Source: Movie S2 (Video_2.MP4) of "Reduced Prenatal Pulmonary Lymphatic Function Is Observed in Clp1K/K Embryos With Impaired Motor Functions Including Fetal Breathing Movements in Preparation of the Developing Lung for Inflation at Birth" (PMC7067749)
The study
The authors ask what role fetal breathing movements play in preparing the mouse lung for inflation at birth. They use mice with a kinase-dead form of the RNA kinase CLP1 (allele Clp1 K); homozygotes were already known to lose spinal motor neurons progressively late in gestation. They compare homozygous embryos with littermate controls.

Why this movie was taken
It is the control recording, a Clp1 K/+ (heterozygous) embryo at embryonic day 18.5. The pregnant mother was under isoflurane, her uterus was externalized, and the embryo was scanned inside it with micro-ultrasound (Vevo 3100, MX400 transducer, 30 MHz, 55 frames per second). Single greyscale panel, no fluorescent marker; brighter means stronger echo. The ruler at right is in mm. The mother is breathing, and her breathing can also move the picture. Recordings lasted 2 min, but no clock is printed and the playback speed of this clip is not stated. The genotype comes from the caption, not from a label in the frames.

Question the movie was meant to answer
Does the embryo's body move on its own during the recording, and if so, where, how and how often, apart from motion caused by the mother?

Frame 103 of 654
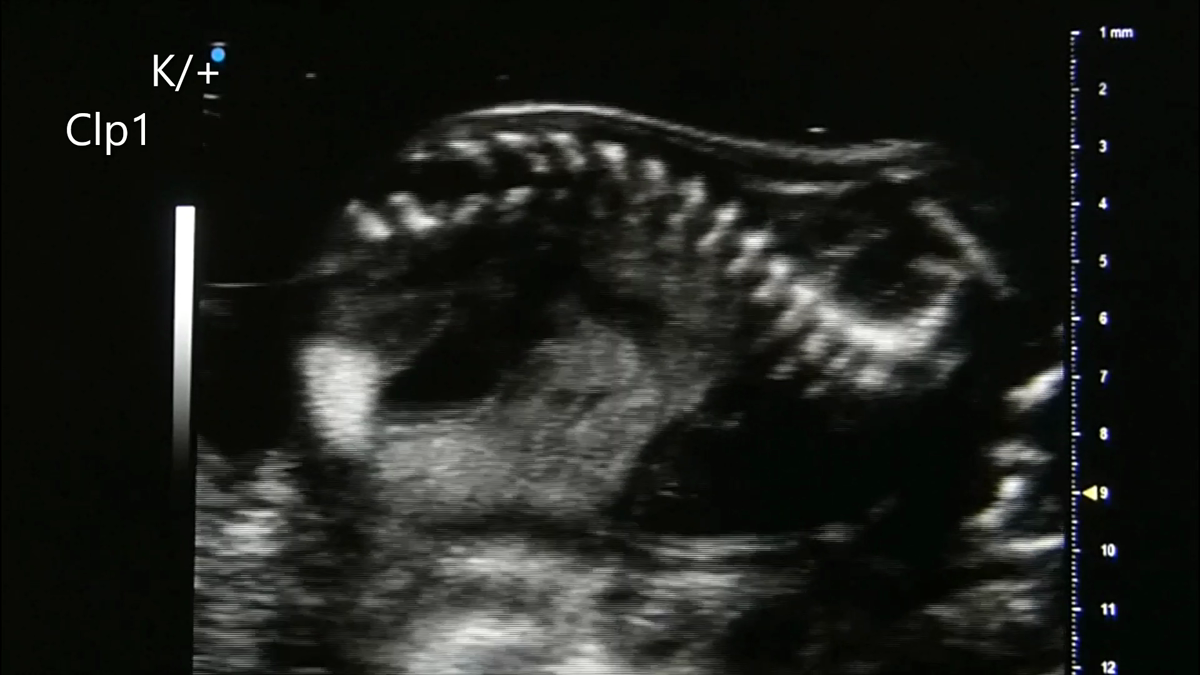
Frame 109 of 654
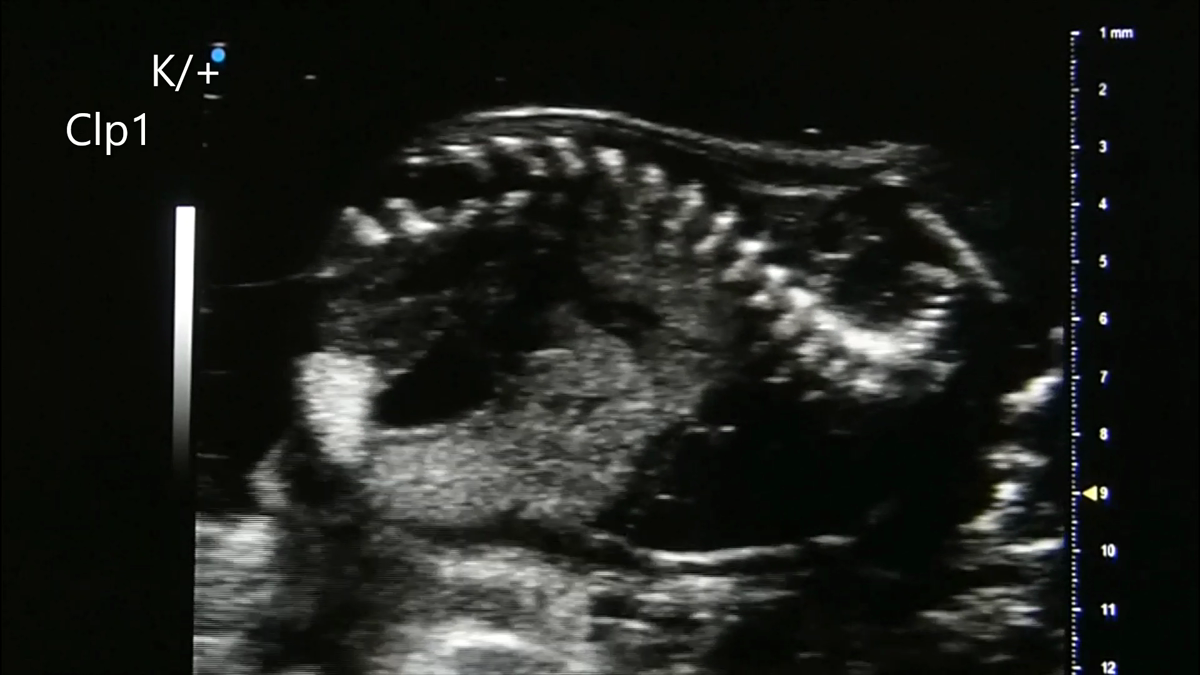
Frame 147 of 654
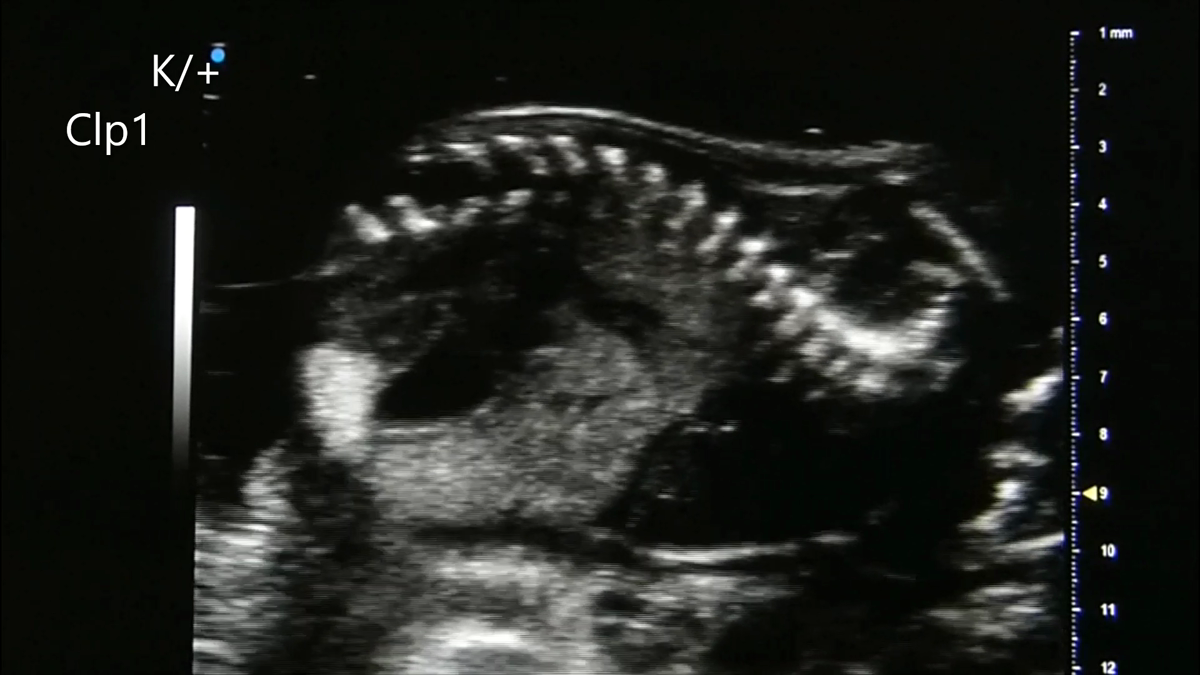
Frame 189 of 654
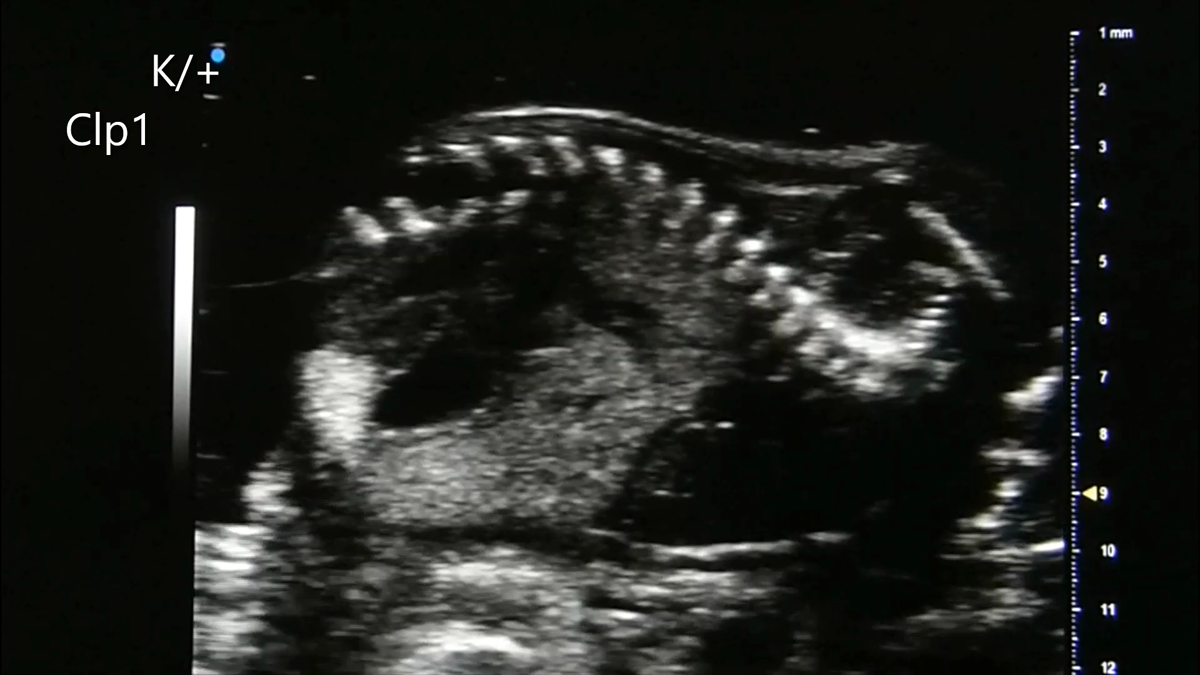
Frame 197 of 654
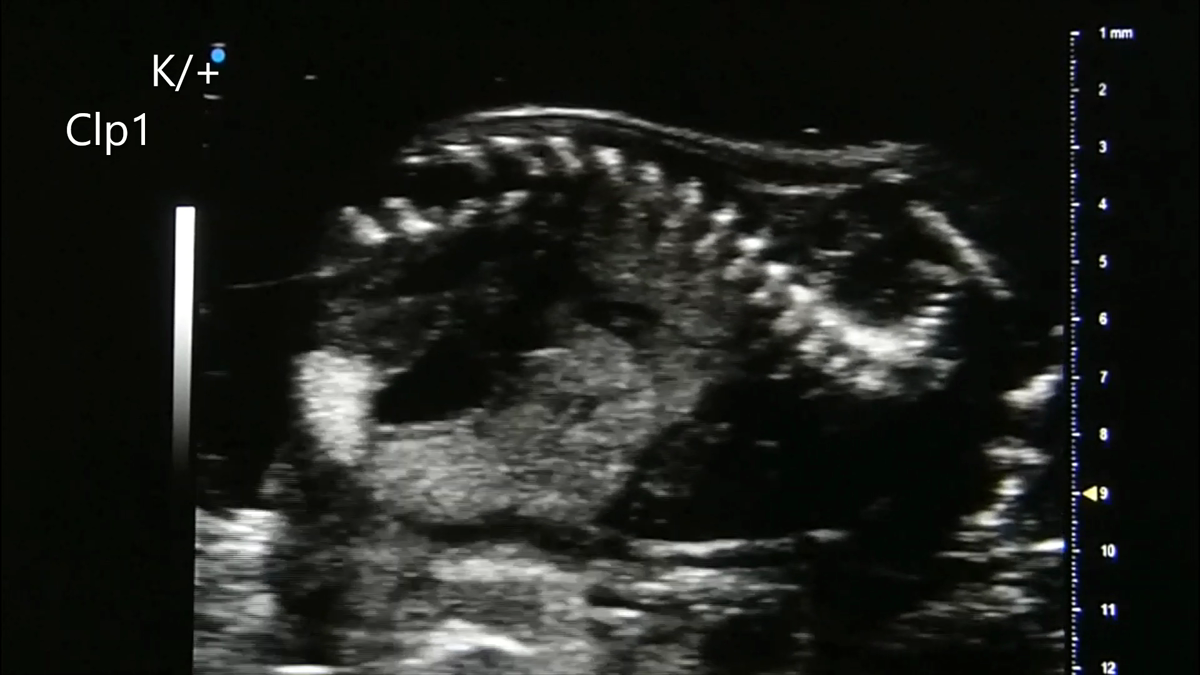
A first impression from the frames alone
Three near-identical trunk bends suggest a stereotyped axial motor burst. At about 53, 264 and 545 the lower spine rises 0.4-0.5 mm, the ventral echo sinks 0.3-0.4 mm, the liver bunches into a steep lobe and the spinal chain separates into two rows. Each bend starts within six to eight frames and reverses to nearly the same posture, while the tissue beside the ventral echo is almost still at onset. The third bend reverses before the next push. Inference: recruitment of one repeatable axial muscle pattern by spinal motor neurons would explain this; a startle-like event, a gasp or a local uterine contraction is a rival. The full return distinguishes it from drift.

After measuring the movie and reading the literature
Mouse fetus repeats one trunk curl three times
In one ultrasound clip a late-gestation mouse fetus makes the same fast, reversible trunk curl three times, apart from its mother's breathing; the paper shows the clip as evidence of fetal breathing movements, yet the spine moves about as much as the chest.

What could not be tested comes first: nothing here records muscle, nerve or uterine pressure, so the cause is inferred, from three events in one embryo.

The clip shows two kinds of motion. Every 40-46 frames the mother's breath pushes the whole picture up, 15 times. Three times, starting near frames 53, 265 and 547, the fetus does something else. Within 6-8 frames the chest-side echo and left ribs sink 0.3-0.45 mm, the back rises and slides left, and the lower spine moves about 0.47 mm in total, while tissue outside moves about 0.1 mm. The posture is held, then reverses nearly fully.

These are real and alike, 3 of 3. Their motion fields correlate 0.87-0.95 with each other but -0.01 to -0.33 with maternal pushes. They begin at 0.79, 0.65 and 0.28 of the maternal cycle, and nothing outside the fetus shifts by more than 0.04 mm just beforehand. The third is almost over before the next push.

'Bend' needs care. Rotation of about 3 degrees with translation explains 63-71% of the field. A curl remains: the chest-to-back line turns about 7 degrees, the mid-to-lower back 1-1.6, and the rib-to-lower-spine chord shortens 0.2-0.3 mm. Liver bunching and the double spinal row may partly be roll through the imaging plane. The first reader's 0.4-0.5 mm rise is really total displacement.

The K/K clip has 15 pushes and no such event: between pushes it moves at most 0.053 mm, where a synthetic turn of the control's size would read 0.345. Its push fields are more variable, so a small event hidden in a push is not excluded, and one embryo cannot establish a genotype effect.

The paper offers this movie as evidence of fetal breathing, defined as sudden diaphragm displacement followed by ribcage expansion. These curls are the only candidates in it, so the authors very probably counted them (inference). I see no clear ribcage expansion in plane: distances change by at most 0.14 mm, close to what maternal pushes do; roll could hide it. A breath or gasp that recruits trunk muscle and a startle-like movement both fit; a uterine contraction is less likely but not excluded. No opened figure plots ultrasound.

The observation is confirmed; fetal muscle is the likely source; a single spinal motor pattern is untested. Whole-body fetal movements are known and these events are in the paper under another name. What remains is a caution for this clip: 'breathing' may include axial body movement. Playback speed is unknown, so times are in frames.

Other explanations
1. FBM/gasp with whole-body recruitment (about 45%, part of the best explanation). For: Movie S2 is cited for FBMs and these are its only fetal events; a dark cavity with a bright spot appears above the liver. Against: rib-to-ventral-echo distance falls 0.09-0.13 mm and mid-spine-to-ventral-echo rises at most 0.14, while maternal pushes change them by -0.06 to -0.12; dark area flat at 11.6-12.1 mm2. Roll could hide expansion, so not refuted.
2. Startle/general movement (about 30%). For: spine moves at least as much as chest; held 14-18 frames. Against: limbs and face not clearly in view.
3. Local uterine contraction (about 12%). For: the membrane below does rise about 0.1 mm during bends, and squeezing could give rotation and recoil. Against: no movement before onset; 6-8 frame rise is quick for smooth muscle (established knowledge), though playback speed is unknown.
4. Maternal breathing or movement (about 5%). Against: opposite field, no fixed phase.
5. Probe/plane shift or splice (about 5%). Against: surroundings nearly still; only the last frames near-duplicate. Roll of the fetus itself probably adds to liver bunching and the two rows.
6. Hiccup (about 3%). Against: held plateau, not a twitch.

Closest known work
Nearest opened: PMC7067749 (passages): same movie; reports FBMs in controls and none in one K/K, defined by diaphragm and ribcage. Left as new: in this one clip, a measured, repeatable trunk curl with no clear in-plane ribcage expansion.
PMC5974044 (opened, passages): review of human fetal startles, general movements and simple stereotyped early bending; same broad class, different species and stage.
Niblock et al. 2020 (not found in my searches, not opened; known only as cited in PMC7067749): sporadic, clustered or rhythmic FBMs in unanesthetized mice. It may describe trunk motion; I could not check.
PMC6679383 (search abstract only): mouse fetal mouth movements.
PMC8488643 (search abstract only): another Clp1 mutation with lower motor neuron loss.

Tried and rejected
Heartbeat calibration of playback speed: no clear peak, so no fps. Rest-template tracking of the lower spine failed in bends, at the search limit; replaced by frame-to-frame optical flow. Warp correlation of liver as a roll test: 0.53-0.69 in bends, 0.65-0.68 in pushes, not decisive. Dark-area measure of the thorax: flat and crude. Pure rigid rotation rejected as the whole account: chest and lower spine turn by different angles. Slow change in K/K after about frame 370 is drift. First version of the K/K sensitivity script returned no output and was rerun at lower resolution. Literature searches found no quantified axial bend in mouse FBMs.

